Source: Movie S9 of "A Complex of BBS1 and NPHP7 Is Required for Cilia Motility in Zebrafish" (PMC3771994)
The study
The authors inject morpholinos into one-cell zebrafish embryos to knock down bbs1 or nphp7.2, genes related to human ciliopathies, and examine the embryos, their pronephric (kidney) tubules and their cilia.

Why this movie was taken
It belongs to a set recorded at several positions along the pronephric tubule in control and knockdown embryos. This one is the cloaca area of a live embryo injected with nphp7.2 morpholino (0.2 mM); p53 morpholino was co-injected to limit nonspecific effects. The embryo carries Tg(βact:Arl13b-GFP), which labels cilia with GFP (bright in this single greyscale panel). Age 55 hpf. The embryo was treated with BDM to remove interfering signal from blood flow and mounted in agarose. Confocal imaging, 25× objective, 30 frames per second, replayed in real time; 60 frames, so about 2 s if no frames were dropped. No clock is printed. Scale bar 10 µm. The picture is rotated, leaving black corners; no structures are labelled in the frames.

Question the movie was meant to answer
What do the GFP-labelled cilia in this region do during the recording, and do they all behave alike?

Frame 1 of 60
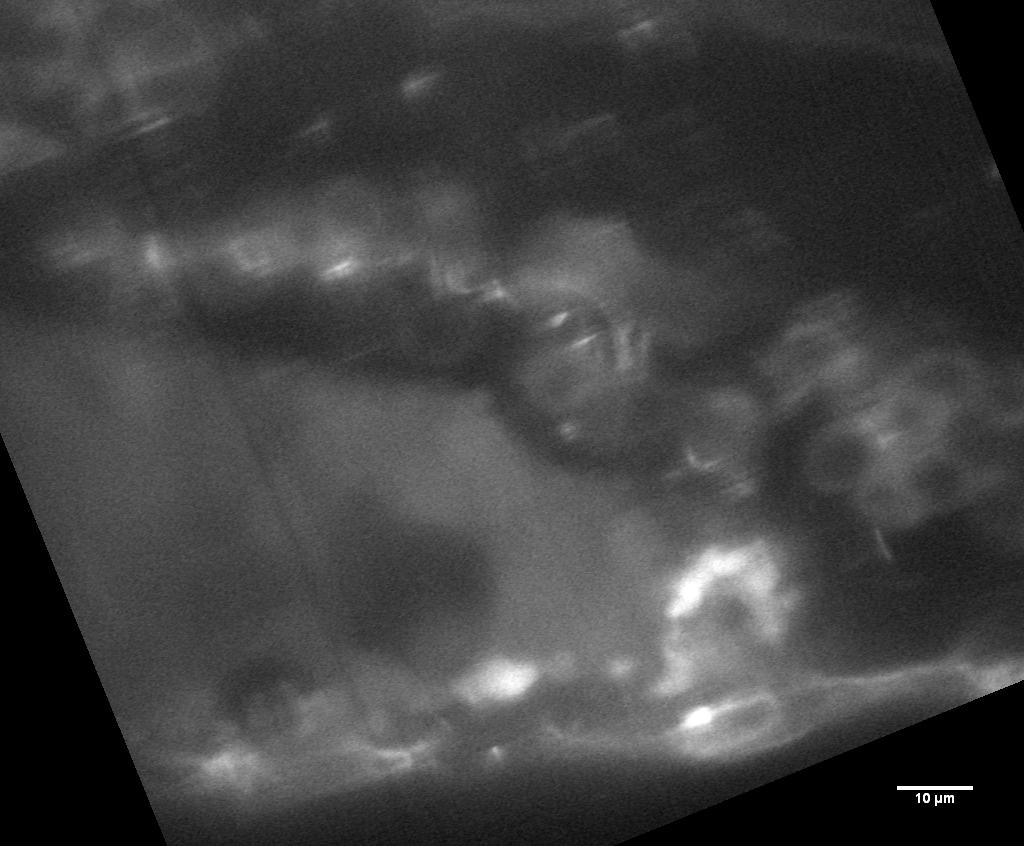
The cloaca is where the two pronephric ducts, fused just before it, reach the outside (PMC1781496). Motile cilia in the duct lumen normally help drive filtrate toward this exit, while many surrounding cells carry one primary cilium that is usually immotile. Number alone does not decide it: in the zebrafish duct even single cilia have the 9+2 structure of motile ones (PMC1781496). Arl13b-GFP marks the ciliary membrane of every kind, so only movement will separate them. NPHP7 (Glis2) is a transcriptional regulator linked to kidney disease, so its knockdown could affect motility indirectly, or the tubule epithelium itself. BDM stops the heartbeat, removing blood flow as a source of motion.

Cilia are present despite the morpholino. Isolated rods roughly 3-6 µm long, scattered through the tissue, look like primary cilia. Others line a band of cells that is probably the distal duct, because control embryos carry their luminal cilia in the same position; fine parallel streaks where it turns toward the cloaca could be several cilia or one caught mid-stroke. The hazy area with darker round patches is probably the end of the yolk extension, not a dilated duct. The intensely labelled arch beside the surface may be epithelium around the opening. One frame cannot show beating.

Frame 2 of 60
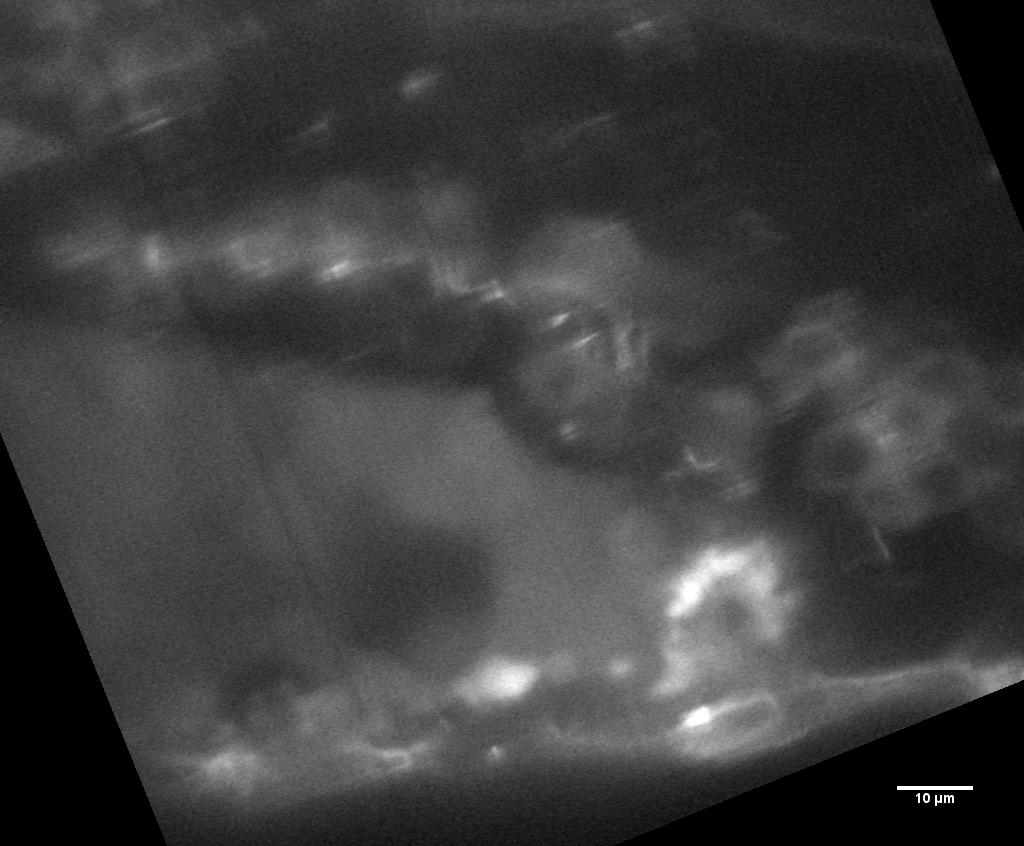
Most cilia hold their position and shape over this 33 ms step. The isolated rods in the surrounding tissue keep their angle and length, as immotile primary cilia would, and the curved cilium above the arch keeps its bend, so curvature alone is not evidence of a stroke. The parallel streaks where the band turns also persist, which favours neighbouring cilia over one caught mid-stroke. The arch keeps its outline, giving no sign that the tissue around the presumed opening contracts.

One possible exception is the intense cilium within the band, whose labelled streak slides a fraction of a micrometre along its length, away from the cloaca. A single small step could still be a focus change, but its neighbours do not make it.

Motile pronephric cilia in zebrafish can beat at around the frame rate used here, so one could complete nearly a cycle between frames and look still. Immotility, or any effect of the knockdown, therefore remains unproven.

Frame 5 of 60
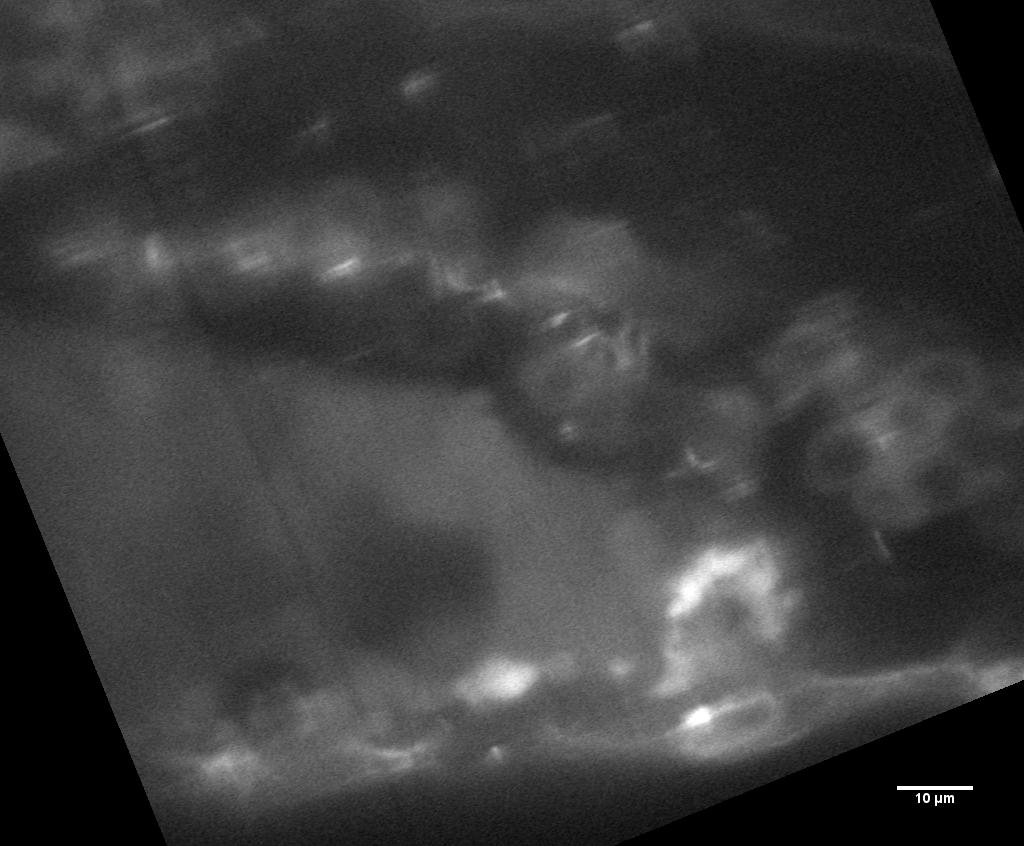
One cilium in the fine group where the band turns now bends as a motile cilium does. For two frames the upright bundle, briefly sharper, opens into a fork: a branch pivots from the base and its tip swings a few micrometres toward the nearer of two short rods. The faint companion streak and both rods keep their places, so a tissue shift or focus change cannot explain it, and dynein-driven bending is the likeliest cause.

Elsewhere in the band, the intense cilium slides back about 0.8 µm along its length, toward the cloaca, and a fainter site further from the cloaca changes from a diffuse V to a short bar. These moves do not share the timing of the fork, so more than one duct cilium appears active.

The curved cilium above the arch and the isolated rods stay still. Cilia here therefore differ in behaviour, and nphp7.2 morpholino has not abolished all motility. At 30 frames per second I cannot read a beat frequency or judge whether the stroke is normal.

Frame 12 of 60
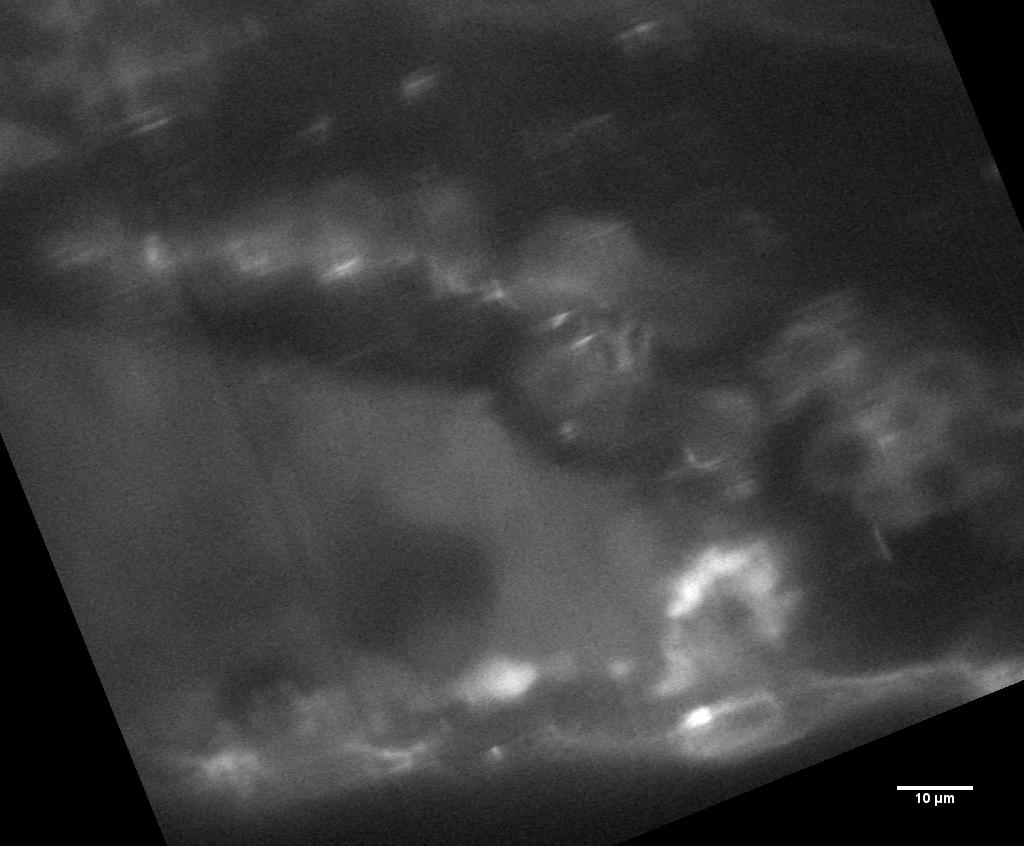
The motile cilium where the band turns swings back and then out again without leaving its base. The fork closes into an upright bundle for about 0.1 s, then reopens, and by the end of this 0.23 s the branch has stayed toward the nearer short rod for two frames. Recurrence from one anchor strengthens the case for repeated dynein-driven bending over a single displacement. Both short rods hold their angle.

The intense cilium within the band also moves on its own schedule: its labelled streak slips more than 1 µm away from the cloaca and returns within about two frames. That speed, with still neighbours, fits a second motile cilium seen partly along its bending plane. The fainter site further from the cloaca flickers too.

The curved cilium above the arch keeps its shape, so fluid stirred nearby does not visibly push it. The isolated rods also stay fixed, as expected of primary cilia. Motility is therefore confined to the duct band but present at several sites in it. Nothing visible tracks luminal flow, so I cannot say whether these strokes move fluid.

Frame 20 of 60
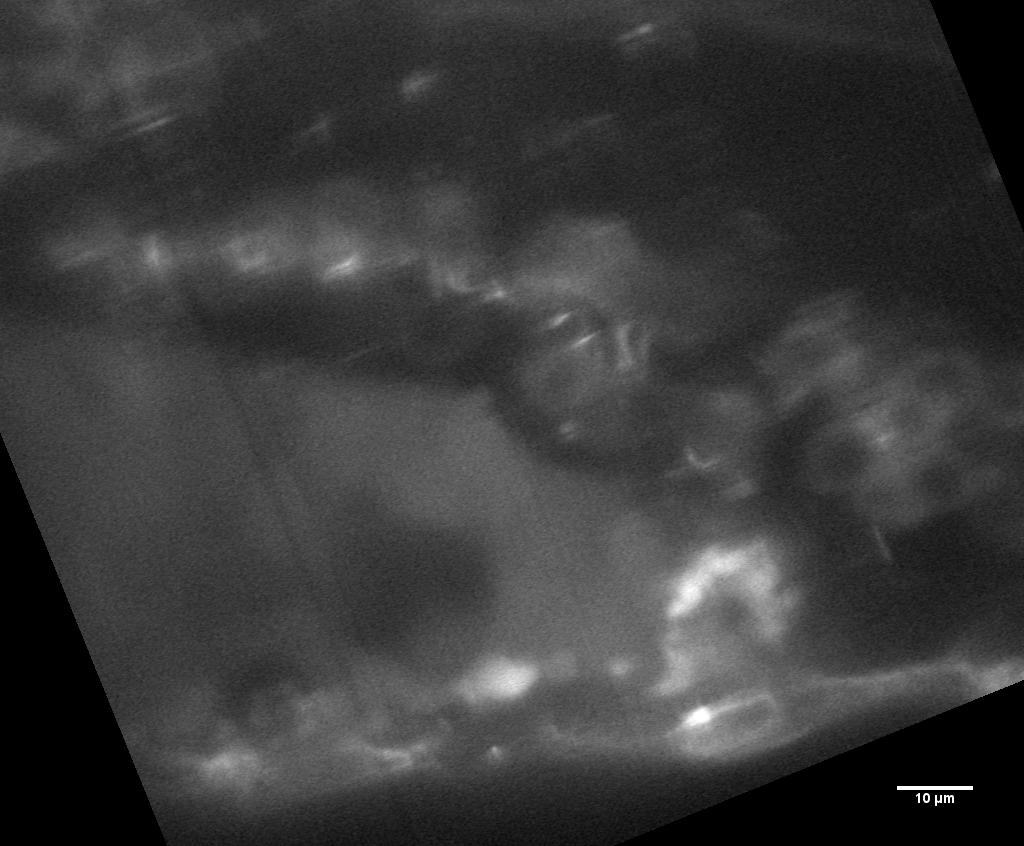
The motile cilium where the band turns first stays bent over, then straightens and stops changing. The fork persists for another 0.1 s, so the branch has held that side for about five frames in a row. It then closes into the upright bundle, which keeps nearly the same outline for the last five frames. Either the cilium beats in bouts with pauses, or its beat has briefly fallen into step with the frame rate. The second is harder to square with the uneven switching before it.

The intense cilium within the band is active meanwhile. Its streak slides about 1.7 µm away from the cloaca over two frames and comes back over the next two, its largest excursion so far, and the fainter site further from the cloaca switches between V and bar several times. Different cilia of the same duct are thus moving and resting at the same moment.

The curved cilium above the arch, both short rods and the isolated rods in surrounding tissue hold their positions, so this embryo still shows distinct moving and still populations.

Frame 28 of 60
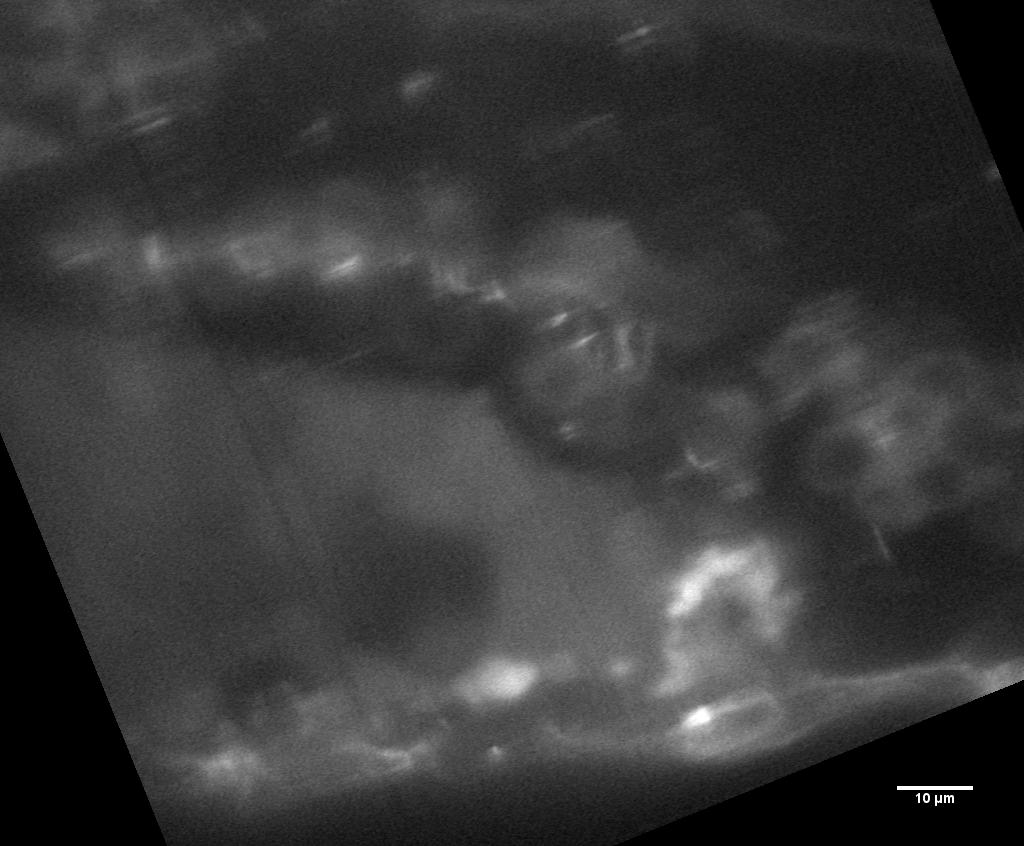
The motile cilium where the band turns stays upright throughout this 0.27 s, with its faint curved companion beside it; only slight changes near the noise remain. It has now held this position for over 0.4 s, which favours a real pause, although a beat locked to the frame rate is not excluded.

Other cilia keep moving. The short rod lying farther from the resting cilium contracts to a compact, brighter spot for a single frame and is a rod again in the next. A cilium swinging to point along the viewing axis would do exactly this, concentrating its label in one place, so this rod is probably motile and not a primary cilium. Its neighbour, the nearer short rod, does not change.

The intense cilium within the band slides back and forth by up to about 0.8 µm, and the fainter site further from the cloaca switches shape again. The curved cilium above the arch and the isolated rods stay still. Motility therefore extends to several duct cilia, each with its own timing, while beat frequency and effect on flow remain unresolved.

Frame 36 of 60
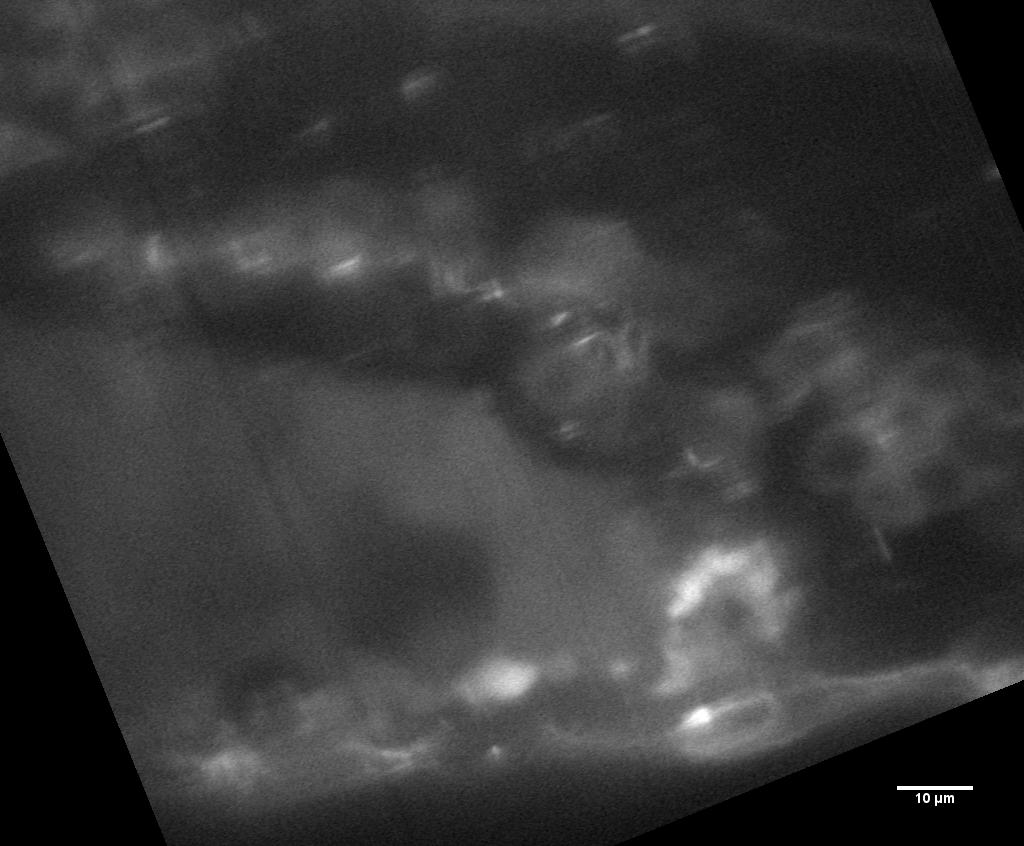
The motile cilium where the band turns ends its long rest. It remains upright for most of this 0.27 s, completing about 0.6 s without a visible stroke, and then its branch splays toward the nearer short rod in the last two frames. Because it resumes the same movement from the same base, the motor is intact and its activity probably comes in bouts. In the control embryos filmed at the cloaca, the beating tufts change in every frame; they hold more cilia, though, so a pause by one could be hidden.

The short rod farther from it again turns into a compact spot for one frame near the start, weaker than before, then returns to its usual angle. A repeated brief flip from a fixed place fits an occasional stroke better than a focus change, since its neighbour is unaffected.

Within the band, the intense cilium slides by about half a micrometre and the fainter site further from the cloaca switches several times. The curved cilium above the arch and the isolated rods do not move.

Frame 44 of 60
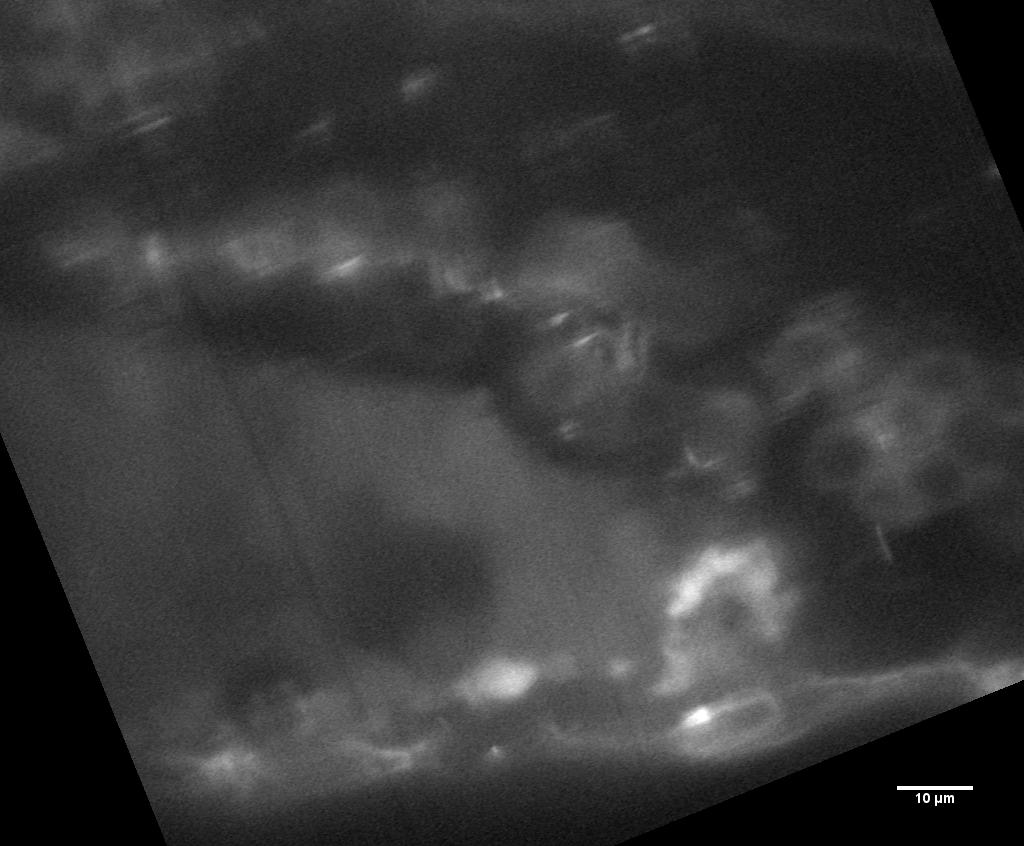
The motile cilium where the band turns now switches often. In 0.27 s it rests upright, splays for two frames, returns upright, splays for two, is upright for one, and splays again for the last three. Several of these changes take a single 33 ms step, so a stroke can be at least as fast as the sampling, and the half-second rest before it was not a sign of slow movement. The intervals are uneven, which suggests irregular beating, though undersampling of a regular fast beat can also produce uneven patterns. As it splays, label at its base brightens once, probably because bent membrane overlaps there.

The short rod farther from it tilts and then contracts to a bright spot over two successive frames before recovering, the clearest sign yet that it swings. The nearer short rod stays put.

The intense cilium within the band keeps sliding, now by only about half a micrometre. The curved cilium above the arch and the primary-type rods hold their angles. Beat frequency and fluid transport remain unresolved.

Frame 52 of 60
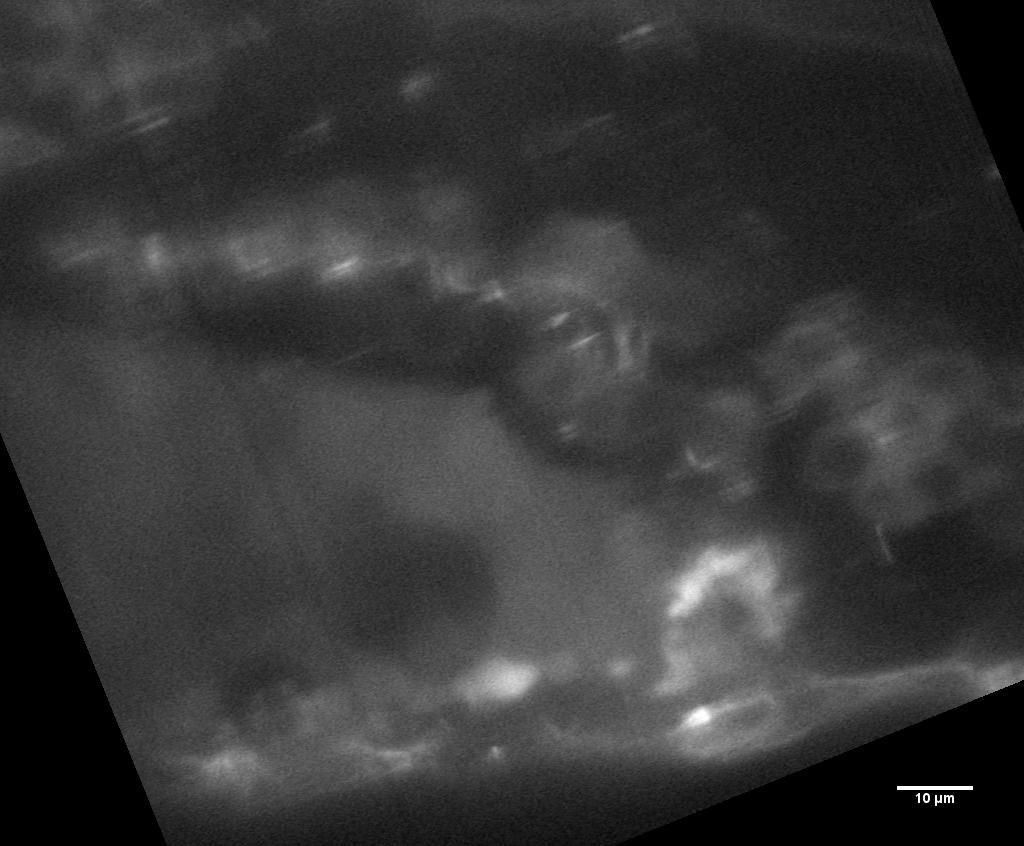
The motile cilium where the band turns slows down again. Over this 0.27 s it is upright for two frames, splays for one, and then stays upright for the last five. Quick strokes and rests of uneven length have now alternated several times, so bouts of activity describe it better than a steady beat, with the caution that 30 frames per second can hide cycles. The splay is as wide as before, so the stroke has not visibly weakened.

The two short rods beside it both keep their angles in this interval. For the farther one, which flipped briefly before, this is a rest and not permanent stillness.

The intense cilium within the band still slides by about half a micrometre, less than its early excursions; the fainter site further from the cloaca is nearly quiet. The curved cilium above the arch and the rods in surrounding tissue stay in place, so no sign appears that fluid stirred by the motile cilia deflects them.

